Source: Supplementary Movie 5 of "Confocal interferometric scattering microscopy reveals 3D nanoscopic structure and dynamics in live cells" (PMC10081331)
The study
The authors adapt a commercial confocal laser scanning microscope to record interferometric scattering (C-iSCAT, 445 nm laser), a label-free contrast from interference between light scattered by small objects and light reflected at the cover glass. They test it on several structures in live cultured cells.

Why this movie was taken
It belongs to the microtubule imaging experiments. A live COS-7 cell (African green monkey kidney) expresses mEGFP-tubulin (microtubules, cyan) and CytERM-mScarlet (endoplasmic reticulum, ER, magenta). The caption says both fluorescence signals were recorded simultaneously, but the first and last frames are grey only, so it is unsure whether colour appears. Grey is background-corrected C-iSCAT contrast: objects can look darker or brighter than background, depending on their scattering strength and height. Single panel, apparently a close-up of the peripheral region in Fig. 4a, which the paper says contains vesicles, ER and microtubules. About 1 image per second, focus-locked, 37 °C; no printed clock, and some frames are repeats. Scale bar 1 µm.

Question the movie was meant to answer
Which structures at the cell periphery can be seen without a label, and how, if at all, do they move or change relative to one another over time?

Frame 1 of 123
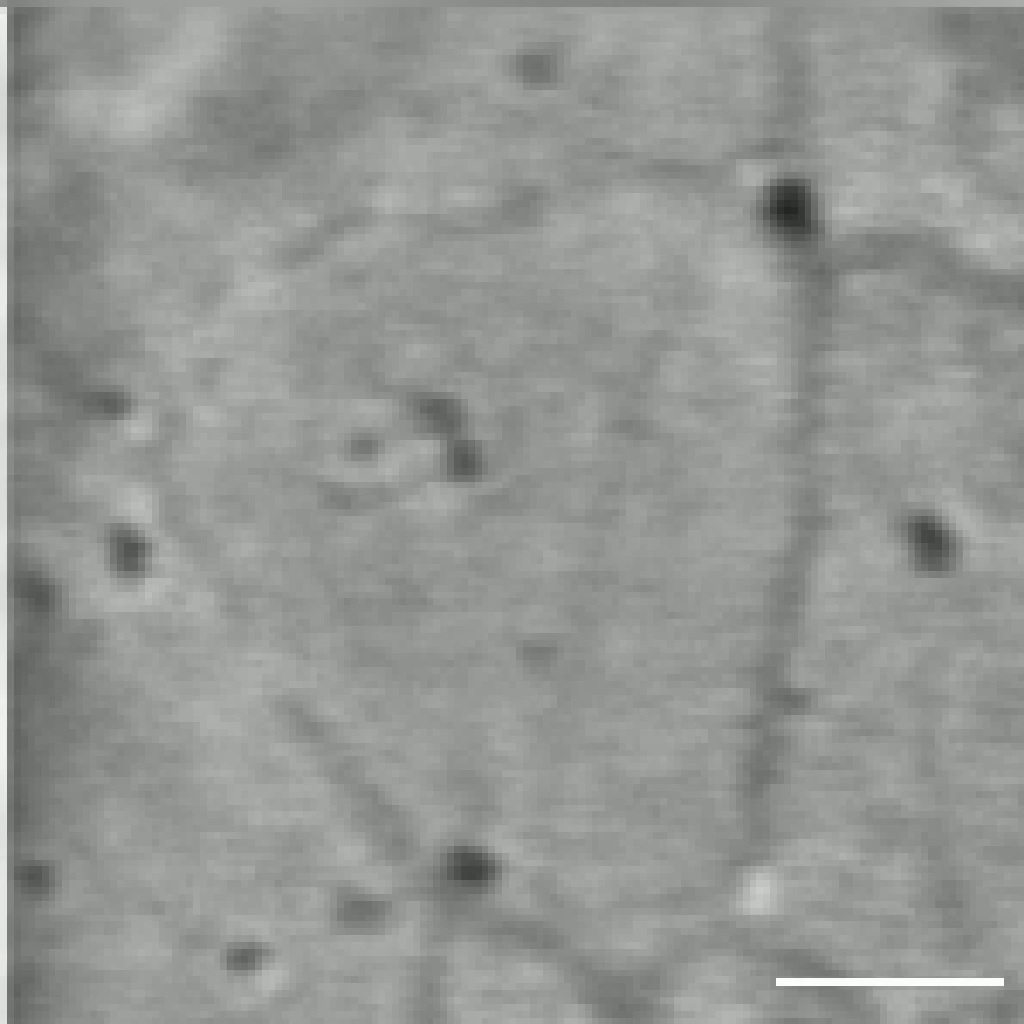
The thin edge of a COS-7 cell is a transport zone, where microtubules serve as tracks for motor-driven vesicles and as scaffolds along which ER tubules are drawn out, fused into three-way junctions and remodelled. That is known from fluorescence work; this movie asks how much of it shows without a label, since C-iSCAT detects any object that scatters differently from the cytoplasm.

At this moment the periphery holds a sparse network of thin strands with compact particles scattered among them. The most continuous strand runs for nearly 3 µm and gives off a curved side branch just below the darkest particle. Branching and curvature suggest an ER tubule, because microtubules rarely branch, but crossing microtubules could look similar, and no tubulin or CytERM signal is visible here to decide. The straighter, fainter segment leading to another dark particle could be either.

The particles are probably vesicles such as endosomes or lysosomes, imaged near the resolution limit, so their true sizes are uncertain. Two sit on or beside strand meeting points, which may reflect tethering, a stalled carrier or chance overlap; others lie apart from any visible strand. One particle is bright, near the lower end of the long strand, and may simply sit at a different height. Only later frames can show which are moving.

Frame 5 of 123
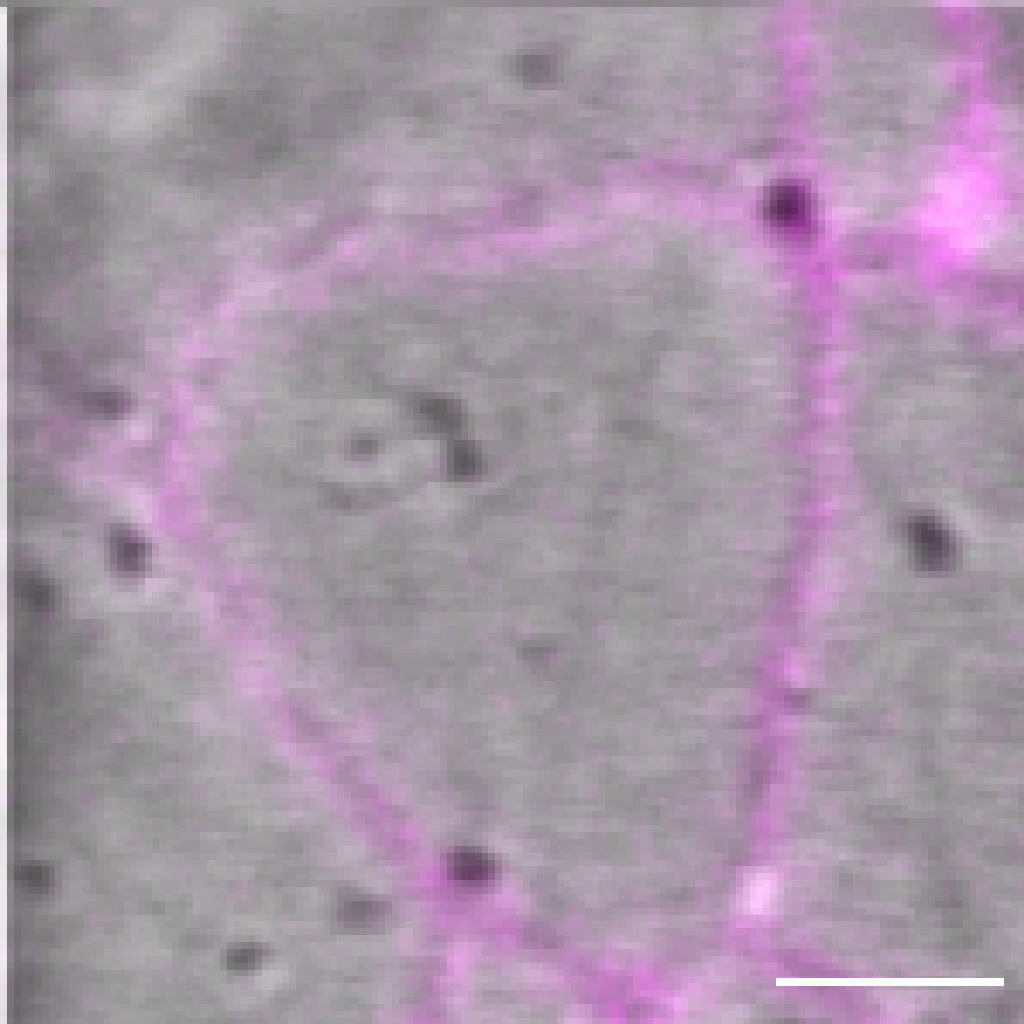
The strands are now largely identified as ER: CytERM-mScarlet follows the long strand, its curved branch and the straighter segment, so even the segment I left open carries ER membrane. A microtubule could still run alongside, since no tubulin signal shows and the CytERM line lies slightly beside the dark strand in places (small shifts between the channels would do the same).

The tubules join into a closed polygon with three-way junctions, typical of peripheral ER. C-iSCAT alone missed much of its left side, perhaps because those tubules lie at a height where their contrast is weak. The strong CytERM patch beside the curved branch has no equally distinct label-free counterpart and is probably a small sheet or crowded tubules.

The darkest particle and the lower one sit at ER junctions, consistent with ER-vesicle contact but not proof of it, while the central group lies inside the polygon, away from ER. Nothing has measurably moved, and the grey image looks unchanged, so this may be the same moment with the ER signal added.

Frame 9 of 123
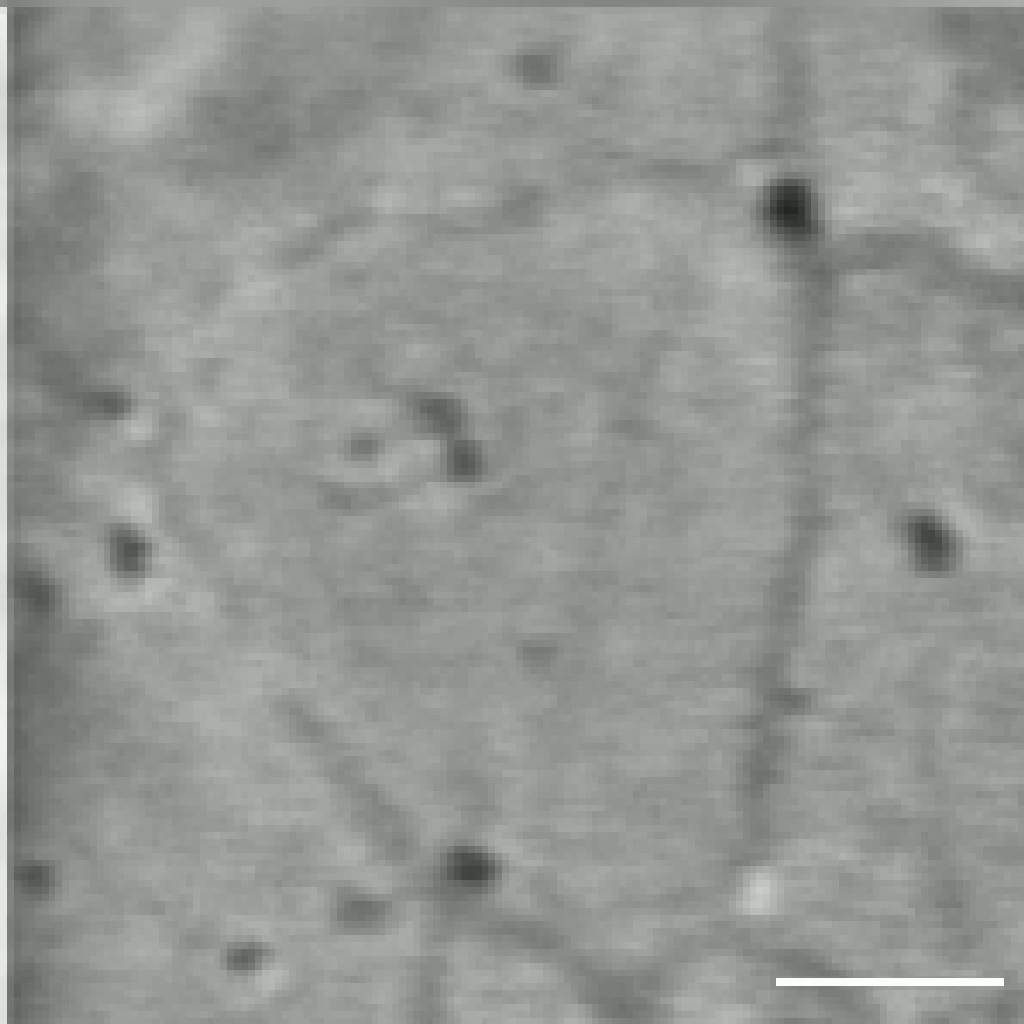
The ER has not changed; CytERM has only been taken out of the display. The particles, the strands and even the fine background texture match the previous frame, so this is almost certainly the same recorded moment. It therefore says nothing about whether the vesicles are tethered or the tubules stable.

Without the label, the ER can be judged on its own scattering: the right side of the polygon and the curved branch read clearly, the upper side is broken, and much of the left side fades into the cytoplasm. A tubule that seems to end here may therefore continue unseen.

One faint, nearly upright line to the right of the bright particle had no clear CytERM signal along it, which makes it a candidate microtubule. It is barely above background, though, and only the tubulin signal could settle it.

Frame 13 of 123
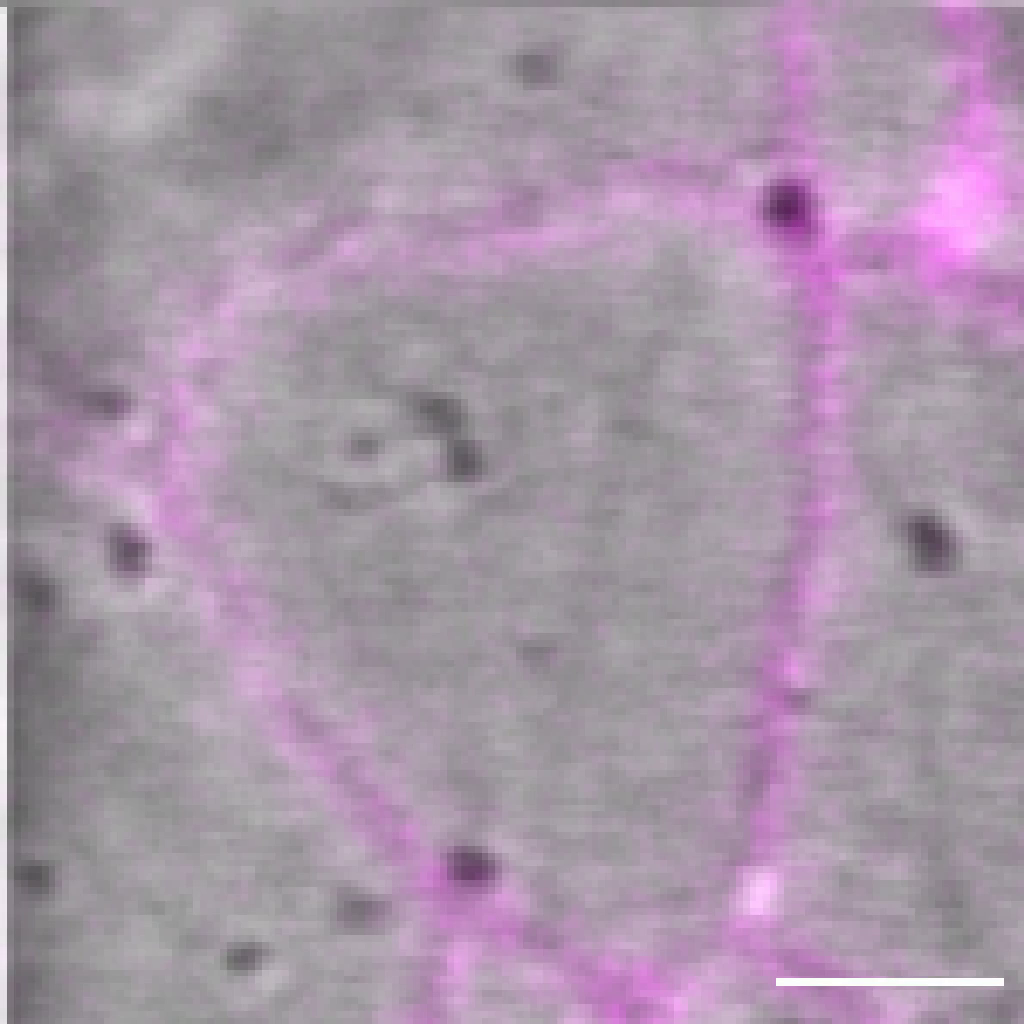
The cell shows no new activity: the vesicles and strands are exactly where they were, so this is almost certainly still the same recorded moment, with CytERM displayed again. It adds no evidence that the ER or vesicles are stable over time.

The overlay does sharpen two earlier readings. CytERM lies slightly inside the polygon along its upper tubule but slightly outside along the long right-hand tubule. A small overall shift between the channels would explain both, so these offsets are weak evidence for a separate microtubule beside the ER. The bright particle also overlaps the long tubule just above its lower junction, so it may be an ER-associated vesicle or a local feature of the ER itself; overlap in projection cannot show contact.

The faint upright line near it still has no distinct CytERM signal, which keeps it a candidate microtubule until tubulin is shown.

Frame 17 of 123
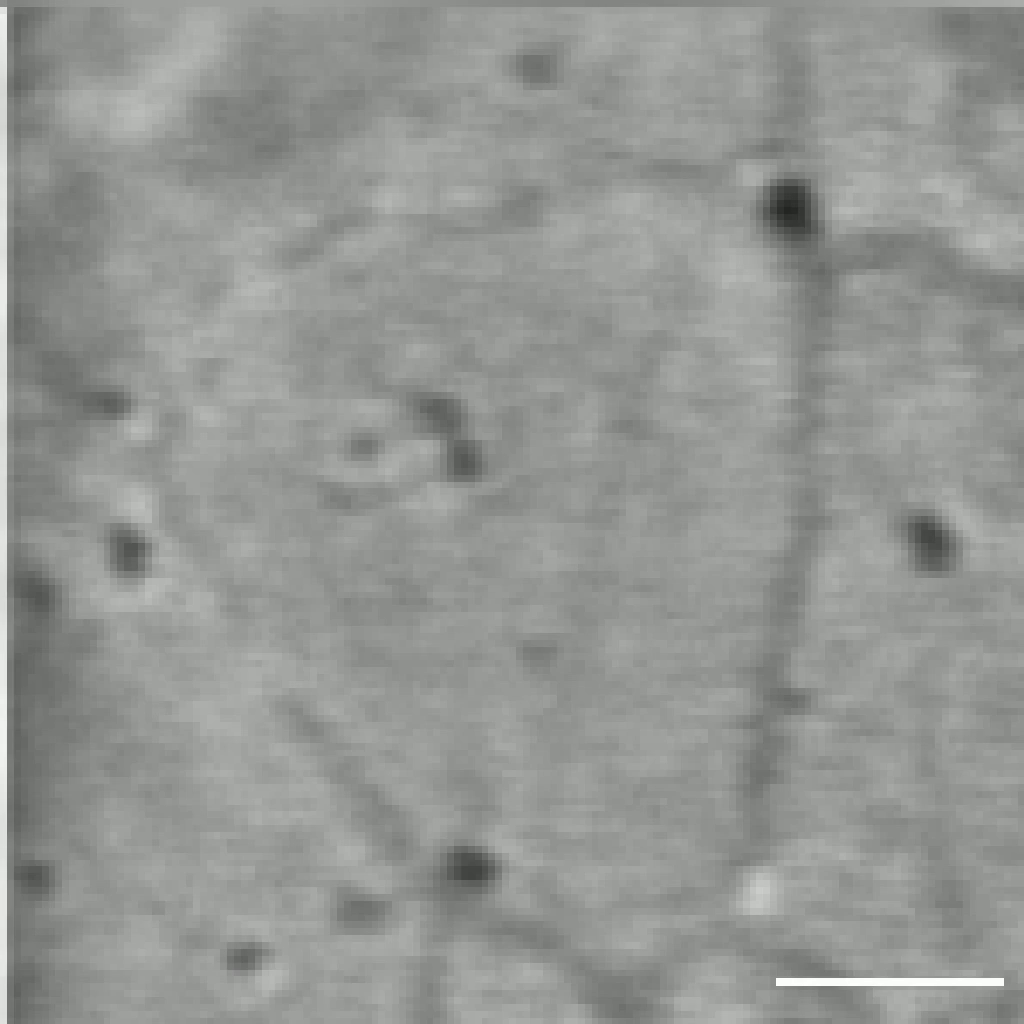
The ER and vesicles again show no change: every particle, strand and patch of cytoplasmic texture matches, so this is almost certainly the same recorded moment with CytERM removed from the display. It still cannot tell us whether the vesicles are held at the ER or the tubules are stable.

The unlabelled view does qualify one earlier reading. Where the strong CytERM patch lay, the cell shows only the curved tubule along its lower side and a slightly lighter area above it. A small ER sheet or tubule cluster there could sit at a height where its interference contrast is weak or reversed, though this is a guess. A short spur also projects from the lower part of the long tubule. It could be a small vesicle, a budding ER branch or a crossing filament, and only movement or the tubulin signal would separate these.

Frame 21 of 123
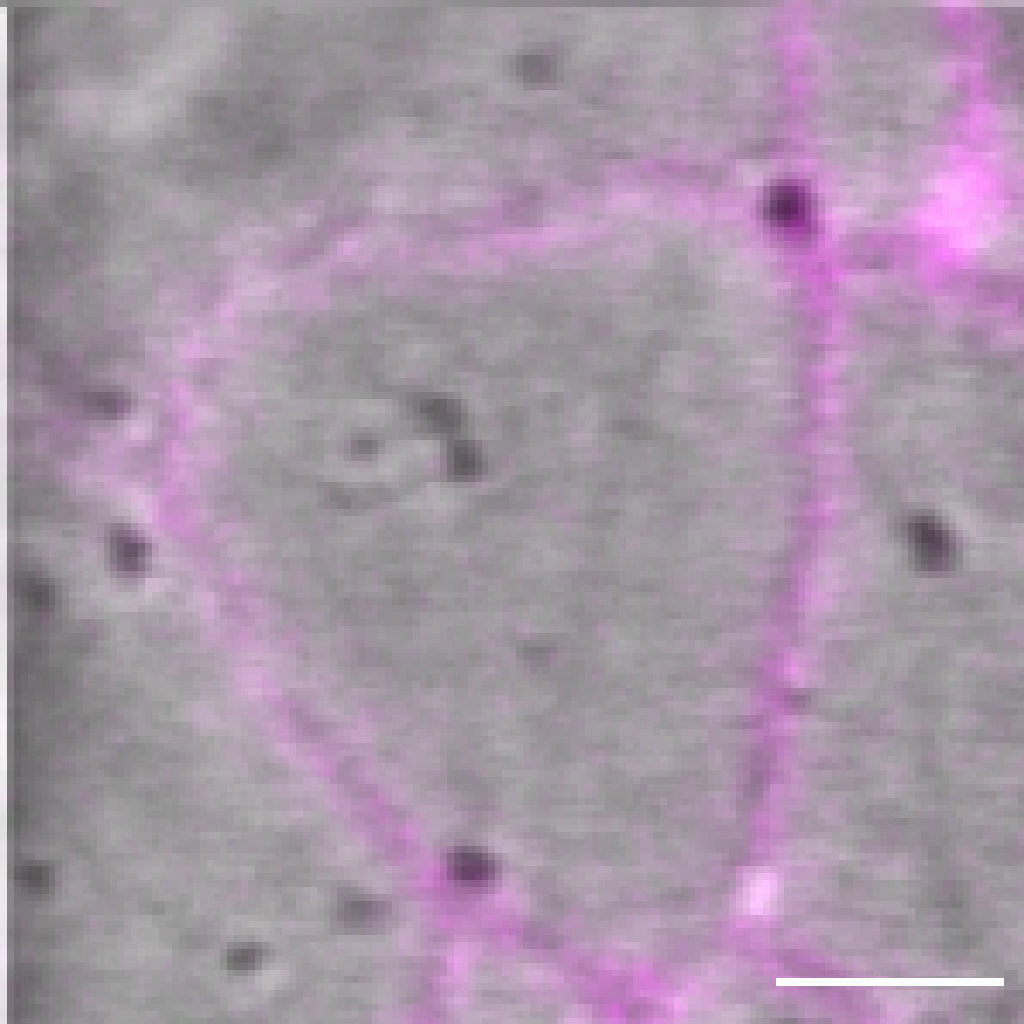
The ER and vesicles show no change. Every particle and strand keeps its place, so this is almost certainly the same recorded moment with CytERM displayed again, and it still says nothing about movement or lasting ER-vesicle contact.

The label does help with the short spur on the long tubule. CytERM brightens on the tubule just above it, but no distinct signal runs out along the spur. That makes a budding ER branch less likely and leaves a small attached vesicle or a crossing filament, although a very short, thin branch could be too dim to see.

The strong CytERM patch also continues away from the polygon as another ER element with no clear dark strand beneath it. The patch therefore probably sits where tubules meet, as small peripheral sheets often do, and it is another stretch of ER that scattering alone would miss.

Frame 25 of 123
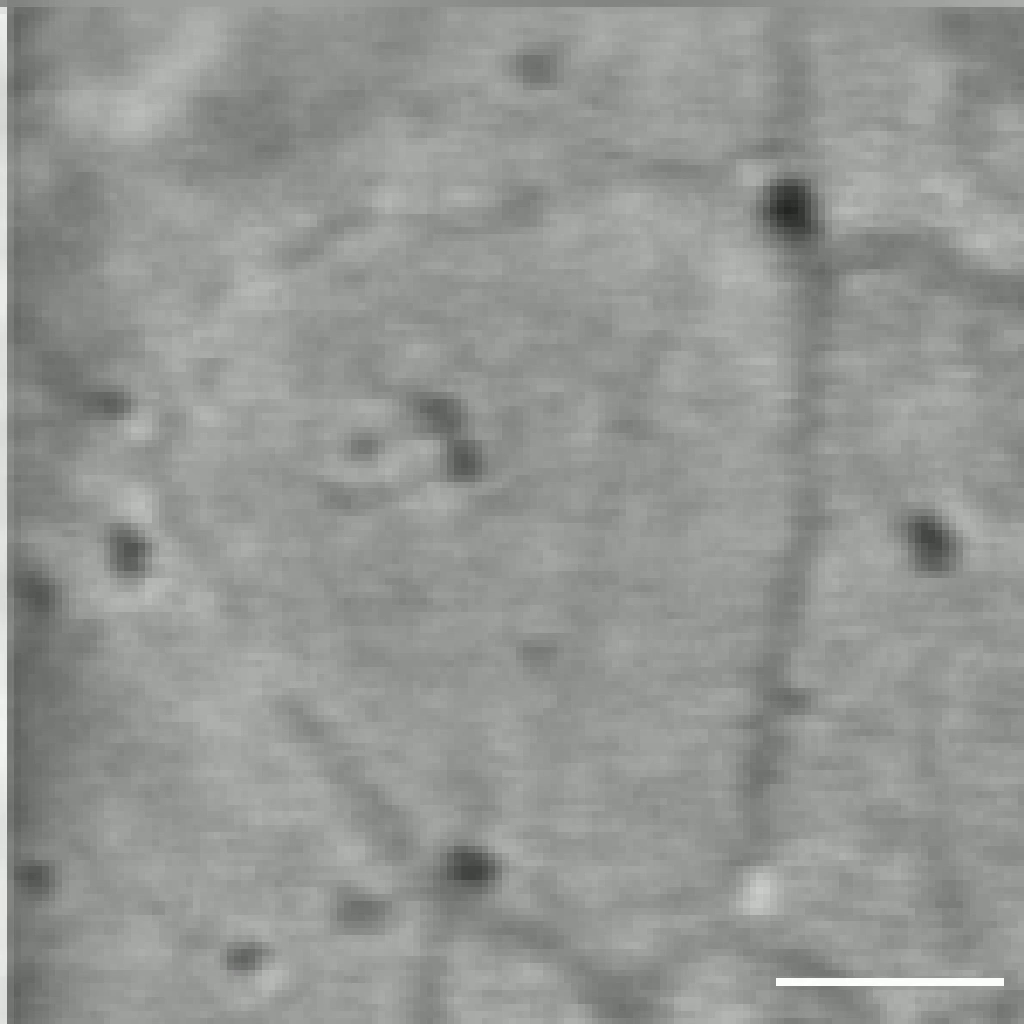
The ER and vesicles show no change: every particle, strand and patch of cytoplasmic texture matches, so this is almost certainly the same recorded moment with CytERM hidden once more. The repeats cannot be counted as seconds of ER stability or vesicle tethering.

The bare scattering does refine where the darkest vesicle sits. The curved ER branch leaves the long tubule roughly 0.3 µm from the vesicle's centre, while the upper side of the polygon approaches from the other side, just above it. The vesicle therefore probably overlies a short stretch of ER between two closely spaced three-way junctions, rather than one junction as I implied earlier. Its strong contrast hides the membrane beneath, so a single more complex junction is also possible. Whether the vesicle touches this ER or merely overlaps it remains open.

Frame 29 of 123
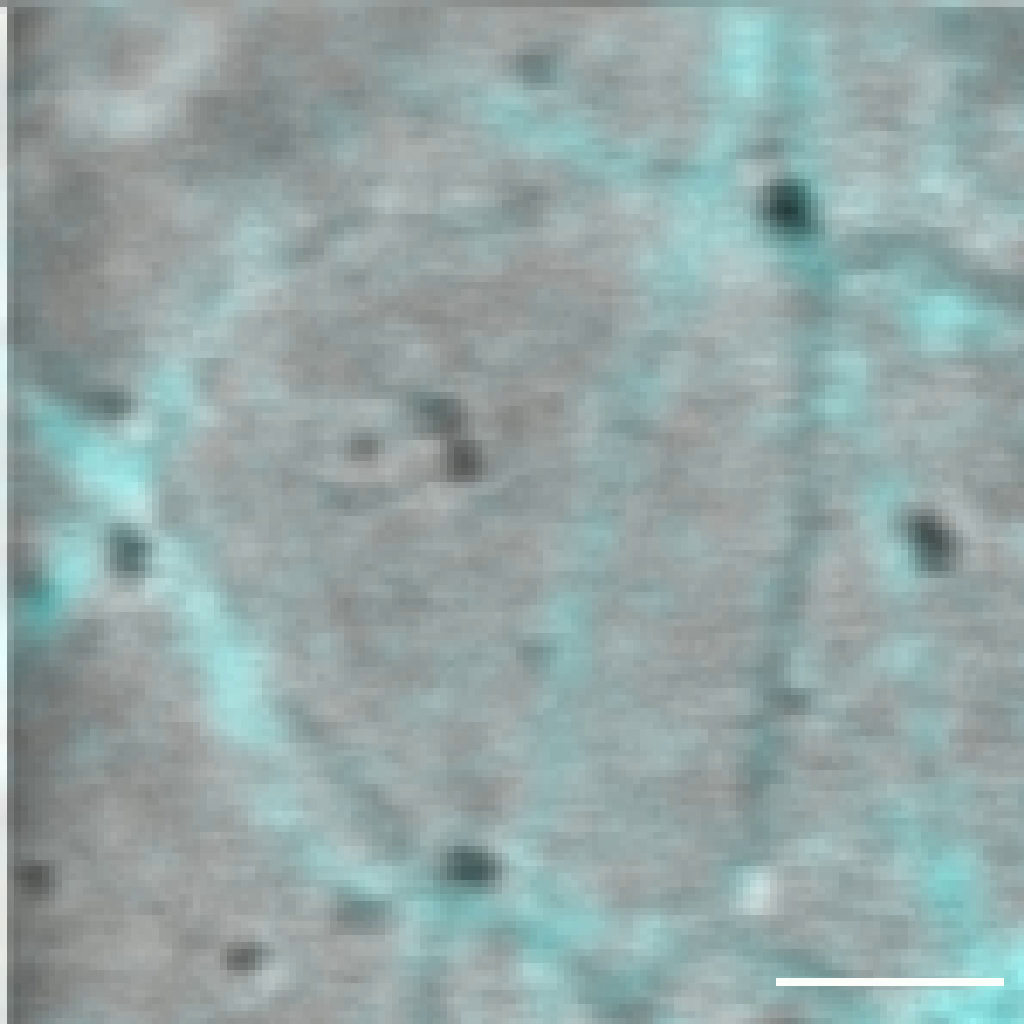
The microtubules now appear as a separate network that only partly shares the ER's routes. mEGFP-tubulin replaces CytERM over unchanged vesicles and strands, so this is almost certainly still the same moment.

One microtubule, or a bundle, crosses the polygon toward the lower junction where no ER was labelled, over only a faint, broken scattering line. Another appears to pass the darkest vesicle and diverge from the long ER tubule, most of which lacks a clear tubulin line. The ER there apparently needs no microtubule along its whole length. On the lower left, tubulin runs roughly 0.2 µm outside the straight ER segment, though channel offset could contribute.

Patchy tubulin along the faint upright line supports my microtubule reading, while none clearly follows the short spur, making a crossing microtubule less likely there. Several vesicles lie on or beside microtubules, but the central group has no distinct one. Proximity would allow motor attachment, but without movement it does not show transport.

